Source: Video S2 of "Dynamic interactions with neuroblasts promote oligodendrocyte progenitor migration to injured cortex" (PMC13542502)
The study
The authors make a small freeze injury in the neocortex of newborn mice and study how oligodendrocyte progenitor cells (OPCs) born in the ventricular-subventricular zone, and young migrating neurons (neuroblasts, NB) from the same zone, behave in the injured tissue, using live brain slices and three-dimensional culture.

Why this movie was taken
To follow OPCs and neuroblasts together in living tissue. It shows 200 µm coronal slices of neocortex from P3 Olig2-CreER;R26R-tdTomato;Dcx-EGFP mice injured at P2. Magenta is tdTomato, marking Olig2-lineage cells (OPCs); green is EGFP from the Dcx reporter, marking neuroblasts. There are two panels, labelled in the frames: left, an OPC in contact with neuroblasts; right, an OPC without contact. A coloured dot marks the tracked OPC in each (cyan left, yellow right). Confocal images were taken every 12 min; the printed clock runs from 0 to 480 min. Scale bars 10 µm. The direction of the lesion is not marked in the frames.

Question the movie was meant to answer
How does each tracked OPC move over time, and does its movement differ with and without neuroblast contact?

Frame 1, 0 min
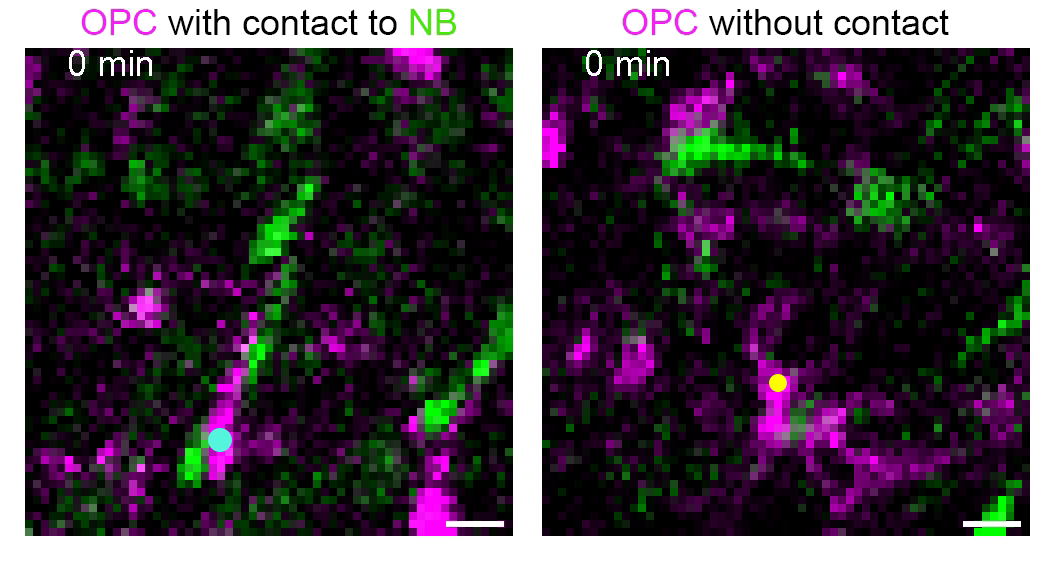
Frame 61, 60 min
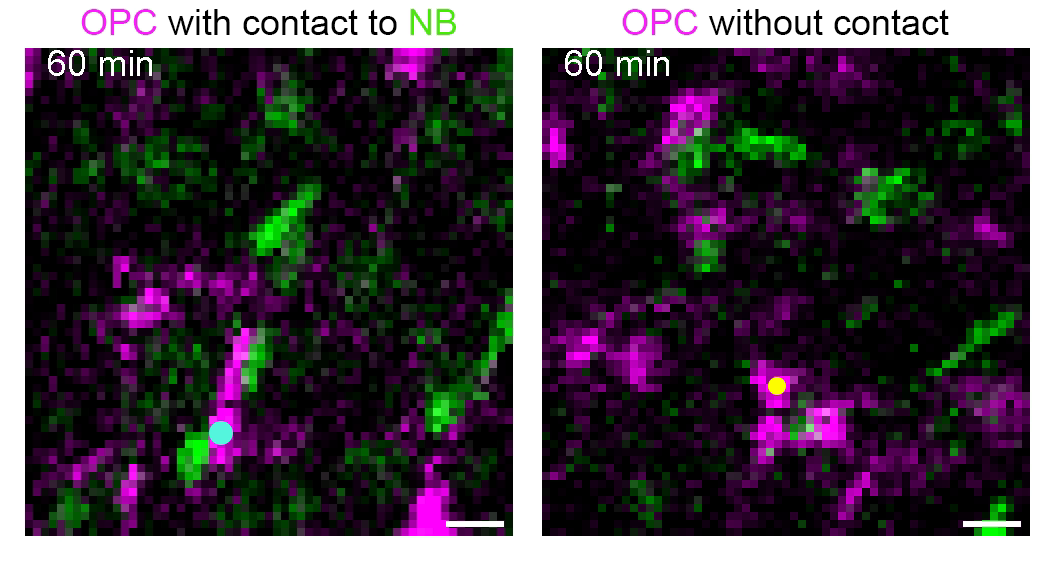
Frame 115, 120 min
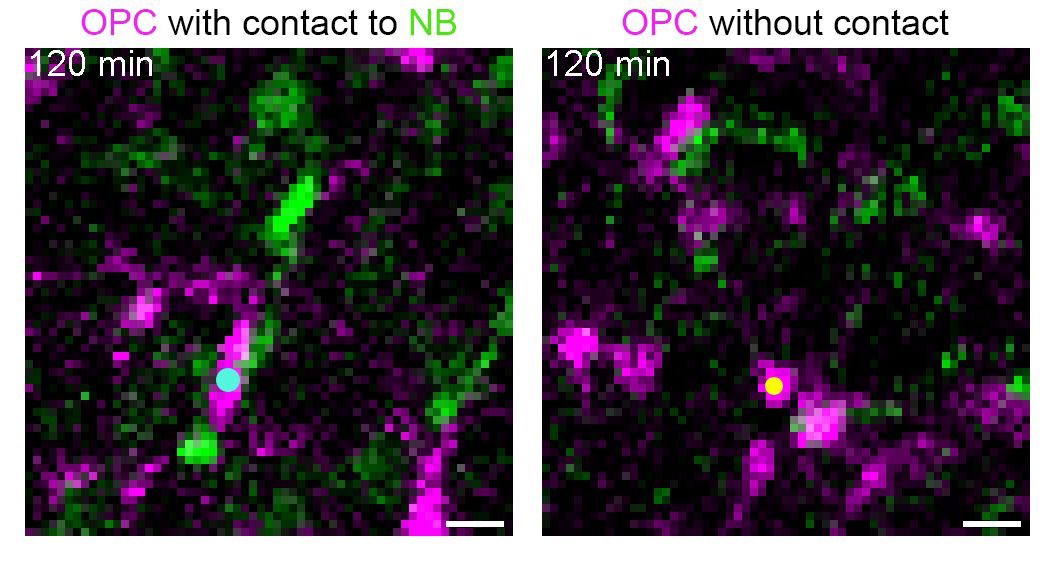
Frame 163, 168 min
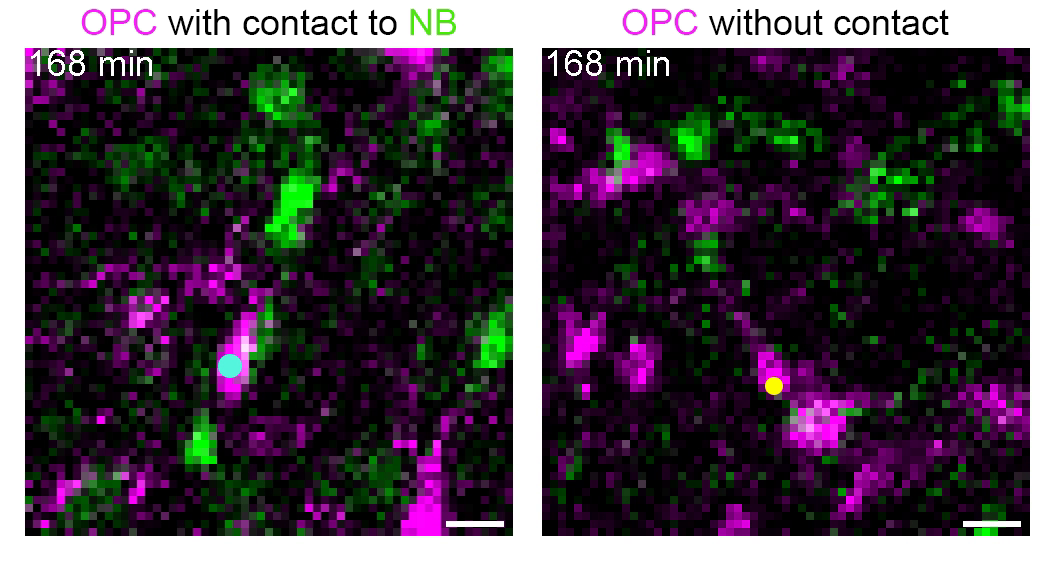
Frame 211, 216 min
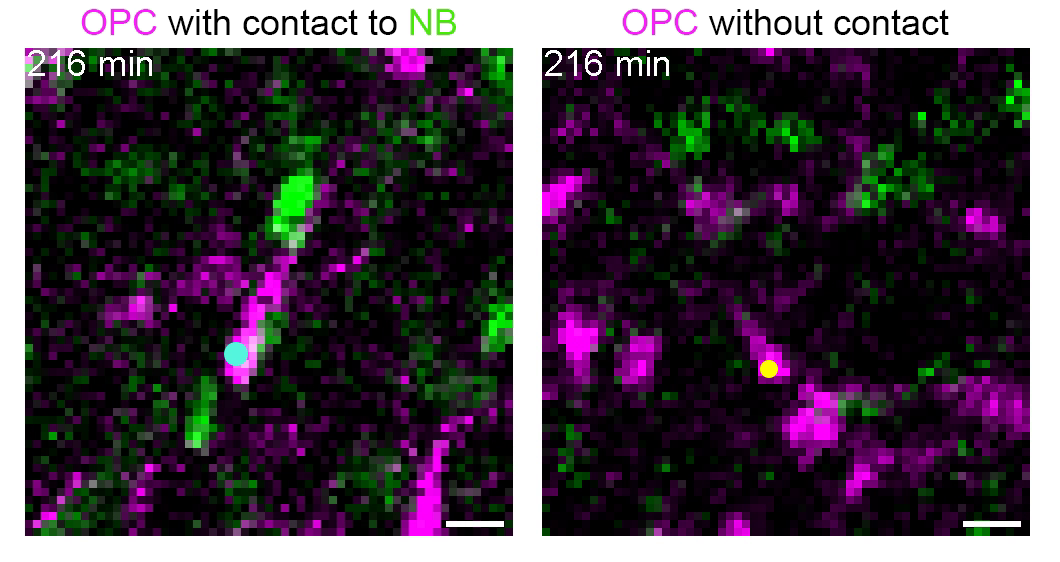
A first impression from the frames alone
A second OPC-neuroblast pair separates: the neuroblast leaves and the tdTomato cell stays behind. Seen: at 0 min a neuroblast soma sits at the tip of a bright tdTomato-positive cell, with its long leading process pointing away. It stays until about 132 min, then a soma appears more than 10 µm farther along that process line by 156 min. Around 156-180 min the tdTomato cell sends a thin process the same way, which is much reduced by 192 min, and its body remains near its starting place. This untracked pair is a useful internal comparison: close apposition was not enough to make this tdTomato cell travel. Inference: what may matter is contact geometry (process along a neuroblast versus tip against its rear), OPC maturity, or matched speed, because a neuroblast that jumps quickly may break the link.

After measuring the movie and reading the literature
Young neuron leaps away from a glial cell
In one cell pair in an injured newborn mouse brain slice, a young neuron that had sat for over two hours near the tip of an oligodendrocyte-lineage cell jumped about 12 µm in 24 minutes, and the visible end of the glial cell did not travel with it.

What is missing comes first. Whether the two cells touched, what the tdTomato cell is, and whether its soma moved cannot be tested here: images are maximum projections, there is no stain, and the soma is cut by the panel edge.

The core event is real, in 1 of 1 such pair. In the lower right of the contact panel a neuroblast soma rests just beyond the apex of a bright tdTomato cell for 132 min, then moves 12.1 µm along its own leading process by 156 min, elongated at 144 min. EGFP empties from the old site as it fills the new one; the regional total stays within its earlier range, with a small rise at 144 min. Drift is negligible and every 12-min image is distinct. Pause, leap and pause are saltatory migration.

The rest of the first reading is weaker. The tdTomato process does fall back around 144-204 min at higher thresholds, but it had grown before the leap and it returns for about two hours afterwards; at a low threshold its end hardly moves. Signal ahead of the tip shows no dip beyond scatter at 192 min. The body cannot be called stationary: only the apex is visible, holding its column while its base narrows.

The simplest account is a saltating neuroblast leaving a tdTomato cell that was not moving in step. The paper already reports stationary multipolar tdTomato cells, neuroblasts faster than OPCs, and transient contacts. The idea that speed matching or geometry decides who follows is untested. The tracked pair's upper neuroblast is slow (at most 2.6 µm in 24 min), but its lower one moves up to 8.9 µm by one segmentation and still remains with the OPC. Across the three long appositions I followed, one neuroblast left first, one pair moved together, and one tdTomato cell left first. The non-contact OPC also makes the largest single tracked step, though the contact OPC goes farther overall.

One point of method remains. Slice analysis included only bipolar, directionally migrating tdTomato cells, so a cell that meets a neuroblast and stays would probably not be counted. This limits how widely the result applies; it does not contradict the paired comparison within 11 OPCs. Neither of the two other movies opened can test it, and Figure 3B could not be viewed. The z-stack, the uncropped field and a census of all appositions would decide.

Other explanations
1. Projection overlap without contact (about 35%; can be true together with the best explanation). For: maximum projections, dim gap between bright tip and soma. Against: stable alignment for about 130 min. Untested.
2. An adhesive link broken by a quick leap, so that speed matching or contact geometry decides who follows (about 10%, lowered on re-check). For: the upper neuroblast of the tracked pair moved at most 2.6 µm in any 24 min, against 12.1 µm here; in the paper junction puncta depend on the contacting domains. Against: one event; by the same segmentation the lower neuroblast of the tracked pair moved up to 5.9 µm in 12 min and 8.9 µm in 24 min (less at threshold 120, and segmentation may merge with a neighbour), yet that pair stayed together. The paper has only 3 OPC process-neuroblast soma sites and does not single that class out as weak.
3. The tdTomato cell is a mature or non-OPC cell (about 20%). For: thick stalk; radial glia are a known scaffold. Against: over 90% of tdTomato cells were Olig2-positive, and near the lesion CC-1 was rare. Untested for this cell.
4. A different neuroblast arrives at 156 min (under 5%). Against: intermediate at 144 min, old site empties as new site fills. For: small rise in regional EGFP at 144 min.
5. Contact repulsion as in embryonic OPCs and interneurons (under 5%): no retraction or reversal of the neuroblast was seen.

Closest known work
Nearest opened: PMC13542502 (source). Same tissue, cells, transient contacts and stationary tdTomato cells. Left as new: one illustrated case of a neuroblast leaving first while the visible tdTomato apex does not follow.
PMC9339236 (opened; commentary on Lepiemme 2022, original not opened): embryonic OPCs repel interneurons with process retraction and turning; neither is seen here.
PMC11790904 (opened, passages): saltatory neuronal migration; same kind of motion, no OPC partner.
PMC8128074 (opened, passages): adult NG2 glia respond unevenly to injury, some unresponsive or stationary; no neuroblasts, slower time scale.
PMC11747130 (keyword passages only): peri-injury neuroblasts; no comparable event in what was returned.
No paper describing this separation came up in 6 searches.

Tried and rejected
Drift, repeated frames, and arrival of a second neuroblast. Two of my own earlier readings were withdrawn on re-check. (a) A firm 4 µm advance of the tdTomato tip: it depends on threshold, about 0.5 px at 70 and 4-5 px at 120-150, and the tip does fall back in 144-204 min at the higher thresholds. (b) A clean speed contrast with the tracked pair: it compared two tracking methods; with one method it holds for the upper neuroblast only. A simple rule that contact predicts movement is not supported by single cells here: a right-panel tdTomato cell stayed nearly still beside an EGFP profile, then left at 3-4 µm per 12 min from 144 min while that profile stayed, passing another EGFP profile at 168-180 min; the non-contact OPC made the largest single tracked OPC step, 4.0 against 2.6 µm, although the contact OPC went farther overall (32.5 against 18.4 µm).

